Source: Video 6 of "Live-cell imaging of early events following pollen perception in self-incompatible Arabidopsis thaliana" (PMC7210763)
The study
The authors made self-incompatible Arabidopsis lines by adding the Arabidopsis lyrata S14 genes (receptor SRK14 in the stigma, ligand SCR14 in the pollen). They film pollen on cut pistils by confocal microscopy to follow pollen hydration, germination and actin in the stigma cells.

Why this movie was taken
It belongs to the tests in which a pollinated stigma is kept in high humidity (100%, against 45% in the standard assay). The stigma papilla cells (Col-0/SRK14) express LifeAct-Venus, which labels actin filaments (green). The incompatible pollen (C24/SCR14) expresses RFP (red). Each frame is a projection of a Z-stack, one per minute; the clock gives time after pollen deposition, from 20 to 38 min. Single panel. Scale bar 10 µm (legend prints "mm", apparently a typo).

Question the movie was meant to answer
How does an incompatible pollen grain behave on the stigma in high humidity, and does the actin of the papilla it touches change or not?

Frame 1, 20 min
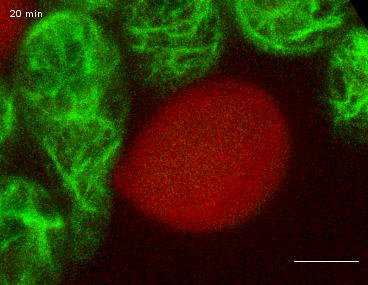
A stigma papilla and an incompatible pollen grain are meeting at the step where the papilla normally decides whether to accept pollen. *Arabidopsis* pollen arrives dry and needs water from the papilla to swell, polarise and push out a tube. In this line, SCR14 on the grain should activate SRK14 at the papilla surface, and in self-incompatible crucifers this signalling restricts water supply and blocks tube entry. Compatible pollen is known to draw papilla actin into a focus at the contact site, probably to guide local secretion. Saturated air offers the grain water that the papilla does not control, so the experiment asks whether hydration and germination can proceed despite rejection, and whether actin responds.

At 20 min the RFP-filled grain already looks well hydrated: it is plump, roughly 27 by 23 µm, rather than a narrow dry ellipsoid. Its tapered end faces the flank of the neighbouring papilla, but no tube is visible; the taper could be residual grain shape or early polarisation. LifeAct-Venus shows that papilla's actin as a mesh with oblique bundles, one approaching the grain-facing edge, but no clear focus there. Bright bundles also occur in papillae away from this grain, so bundling alone is not evidence of a response.

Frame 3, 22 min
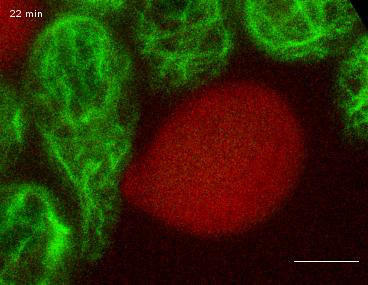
The incompatible grain is probably starting to germinate: its papilla-facing end has changed from a blunt taper into a short, RFP-filled nipple. The shoulders beside it flatten and turn slightly concave by 21 min, and more clearly by 22 min, while the rest of the grain stays rounded. This favours early polarisation over residual grain shape for the taper noted at 20 min. Turgor is probably pushing cytoplasm out where the wall yields, with secretion supplying new tip wall. Humid air may have supplied the water, but this grain alone cannot show that, and the protrusion is still too short to show sustained tube growth or papilla entry.

The papilla's LifeAct-Venus bundles rearrange within a minute: oblique strands shorten or shift, and others gather lengthwise in its narrower part. No lasting actin focus forms opposite the nipple. A neighbouring papilla away from this grain also remodels its bright bundles, so this looks like ordinary actin turnover rather than a contact response.

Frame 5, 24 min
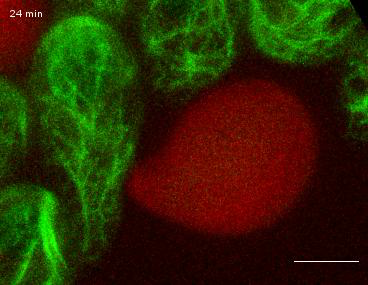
The incompatible grain keeps building its protrusion, which strengthens the case for germination: the nipple has lengthened into an RFP-filled cone, narrower behind its tip than before, with a clearly concave shoulder on one side. From tip to far end the grain lengthens by only about 1 µm, so growth is still slow. Allowing for a small drift shared by the papillae, the tip stays beside the papilla's flank while the grain body moves away from it. The emerging tube is probably pressing on a wall that does not yield, pushing the loosely held grain back, although grain rotation could add to this. The tip has not entered the papilla.

In that papilla, short oblique LifeAct-Venus strands give way to a longer bundle along the grain-facing flank, near the tip. It runs lengthwise rather than converging on the contact, and a neighbouring papilla not touching this grain straightens a much thicker cable over the same two minutes. Ordinary bundle remodelling remains the simplest reading, but the flank bundle's persistence would be worth testing.

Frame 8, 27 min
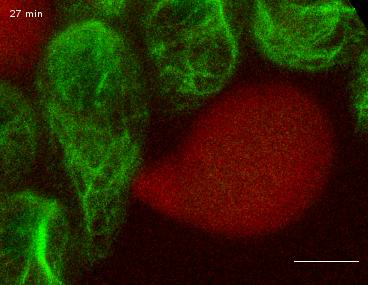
The incompatible grain is now extending a short tube: its protrusion has become a longer, narrower RFP-filled cone with a distinct waist on the side toward the papilla's apex. The grain lengthens by about 1.6 µm in three minutes without widening, which favours polarised wall growth over further swelling by water uptake. After allowing for the shared drift, the tip stays at the papilla's flank while the grain body moves back by about the length gained. This supports the earlier idea that the papilla wall is resisting the tip. Nothing shows entry into the papilla, so SRK14 signalling could still be blocking penetration even though germination has begun.

The flank bundle flagged earlier does not last: it stays visible through 26 min, slanting inward, then frays into a looser mesh by 27 min. No LifeAct-Venus focus replaces it at the contact. The thick cable in the neighbouring papilla bends over the same minutes, so ordinary actin turnover still explains these changes best.

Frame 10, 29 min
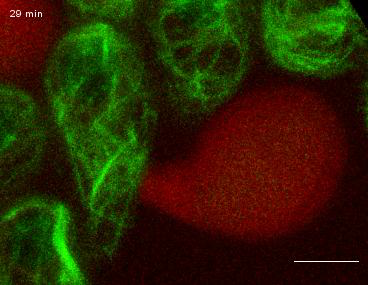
The incompatible grain continues to build its tube, but growth is slowing: it lengthens by only about 0.5 µm in two minutes, roughly half the rate of the preceding minutes. The RFP-filled neck ends more bluntly, and the shoulder above it curves in more deeply. Turgor and wall delivery are probably still driving tip growth, against wall resistance or with a falling supply; the movie cannot tell which. Once the shared drift is allowed for, the tip remains against the papilla's flank and the body shifts back slightly, still with no sign of entry.

The papilla gathers its looser LifeAct-Venus strands into a curved oblique bundle by 28 min, which sharpens and brightens by 29 min. Its upper end approaches the grain-facing side above the contact, but its brightest stretch lies deeper, toward the opposite flank. Finer strands beside the tip align at 28 min, then blur into mesh, so no stable focus forms. Another bundle appears near this papilla's apex, and neighbouring papillae remodel too. Cell-wide actin turnover therefore remains likelier than a local response, though one grain cannot exclude a weak one.

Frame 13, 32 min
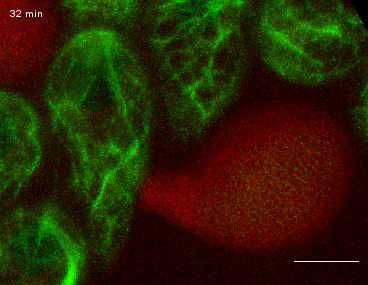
The incompatible grain pivots about its tube tip while elongation almost ceases: its long axis swings by about 7° as the body moves toward the papilla's base, and it lengthens by no more than about 0.5 µm in three minutes. After the shared drift, the tip stays against the papilla's flank, with no sign of entry, so the tube probably sticks to the papilla and acts as a hinge. The RFP-filled neck becomes more distinct and its waist lies farther from the tip. The body also looks slightly narrower; cytoplasm moving into the tube could contribute, but tilt or a focus shift is as likely.

The papilla keeps its oblique LifeAct-Venus bundle throughout, so this cable outlasts the earlier flank bundle. It straightens by 31 min, and its upper end brightens at the grain-facing flank; by 32 min its deeper part thins. That end lies about 7 µm above the contact, so it is not a focus at the tip. Strands near the apex also realign around a dark, probably vacuolar, space. Meanwhile, the neighbouring papilla's thick cable bends into an arch and splays at its upper end. Cell-wide remodelling remains the better explanation, although the stable bundle leaves a weak local effect possible.

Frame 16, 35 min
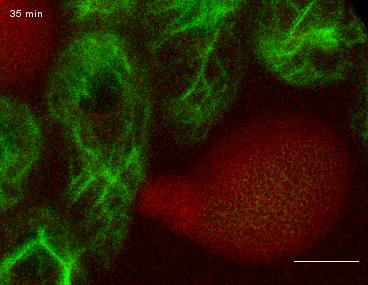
The papilla dismantles the oblique LifeAct-Venus bundle that had looked unusually stable, which weakens the case that it marked a local response. The bundle fragments by 33 min, its remnants and strands from the opposite flank meet in a bright branched node at 34 min, and the node is already dimmer at 35 min. It lies inside the papilla, about 5 µm from the tube tip, so it is probably a crossing of bundles rather than a contact focus. The neighbour that does not touch this grain also remodels visibly: its arched cable becomes diffuse, then sharpens into a forked cable around a dark, probably vacuolar, space. Myosin-driven bundle movement, crosslinking and filament turnover could all act on this one-minute scale.

The incompatible grain gains no measurable length, and its RFP-filled tube keeps the same width, about 5 µm just behind the tip. The body swings only a few degrees farther toward the papilla's base, while the tip stays on the flank. A tube that neither advances nor swells is probably held by the papilla wall or short of growth supply; the movie cannot tell these apart. No entry is visible, and three minutes is too short to call growth permanently arrested.

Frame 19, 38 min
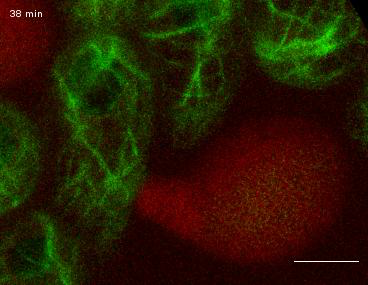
The incompatible grain has effectively stalled: its RFP-filled tube stays short and pressed against the papilla's flank, with no measurable gain in length. With none since 32 min either, growth has stopped for about six minutes, though the movie ends too soon to call it permanent. So this grain germinated in saturated air but has not visibly entered the papilla. That fits humidity bypassing the water block while SRK14 signalling still prevents penetration; in *Brassica*, incompatible tubes that emerge in high humidity are likewise reported to stop at the papilla wall (reviewed in PMC7210762). This grain alone cannot show that SRK14 is the cause.

The papilla rebuilds a long LifeAct-Venus bundle from its opposite flank by 36 min, loosens it into branches at 37 min, then re-forms a thinner one. Its lower end repeatedly meets other strands about 5 µm from the tube tip, so the node is more persistent than its dimming at 35 min suggested. Yet it does not brighten into a focus at the contact, and a similar node appears near the apex by 38 min. The neighbour not touching this grain replaces its forked cable with one lengthwise cable, so general remodelling remains likelier, with a weak local bias not excluded.

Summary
A stigma papilla normally controls whether pollen receives water and whether its tube may enter. Here SCR14 on the grain should activate SRK14 in the papilla, triggering rejection, while saturated air may offer water from outside that control.

At 20 min the RFP-filled grain is already plump (length about 1.25 times width), so hydration came before the movie. It polarises toward the papilla by 22 min and forms a cone by 24 min and a short tube by 27–29 min. The grain with its tube lengthens by only about 5 µm in all: roughly 0.5 µm per minute until 27 min, about half that or less until 32 min, then not measurably. The tip stays at the papilla's flank while the grain body moves back, probably because the papilla wall resists it. From 29 min the body also pivots by about 10° around the held tip. No entry is visible by 38 min.

The papilla's LifeAct-Venus bundles reorganise within minutes throughout: a flank bundle (24–26 min), an oblique bundle (28–32 min), then a branched node (34–38 min). Papillae away from the contact remodel too, so filament turnover and bundle sliding probably explain most of this.

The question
The incompatible grain's behaviour is clear: it is hydrated at 20 min, protruding at 24 min, bears a short tube at 29 min, and is still outside the papilla without further growth at 38 min. The study's other movies supply comparisons. On a dual-pollinated stigma, apparently in the standard assay, measured incompatible grains stay narrow (median length about 1.7 times width at 38 min), so humidity probably lifted the hydration block here. In what is probably the compatible high-humidity movie, the tube makes a knob outside the papilla for about six minutes, then runs along the cell at roughly 4 µm per minute. This tube spends at least 14 min outside. These single examples, made on different stigmas, fit a second block at wall penetration, as reported for high humidity (PMC7210762), but do not prove that SRK14 imposes it.

The papilla's actin changes constantly but forms no lasting focus at the contact (24, 29, 32 and 38 min). Its brightest LifeAct-Venus patch near the tip stays at about 1.0–1.4 times the cell's mean, whereas near two compatible grains the same measure rises above 2 as the tube emerges and enters. A weak response, or one before 20 min, remains possible.

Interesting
1. The papilla's branched actin node stays about 5 µm from the tube tip from 34 min. It could be a weak bias toward the contact or a chance crossing of bundles; I favour chance, since a similar node appears near the apex. Mapping node positions in many touched and untouched papillae would test this.

2. The tube seems to push its own grain backward and later hold it like a hinge. The compatible grain in humid air is also lifted away by about 4 µm before its tube enters, so pushing back is probably normal for a tube meeting the wall, and failure to soften the wall would be what differs. I am moderately confident. Imaging with a papilla wall stain, in compatible and incompatible pairs, would test it.

3. A second RFP-expressing grain lies beside the same papilla's apex, apparently touching it in projection. The papilla may integrate two SCR14 inputs, which would complicate its use as a single-contact readout. I am unsure that they touch; the original Z-stacks could show this, and papillae bearing one or two grains could be compared.

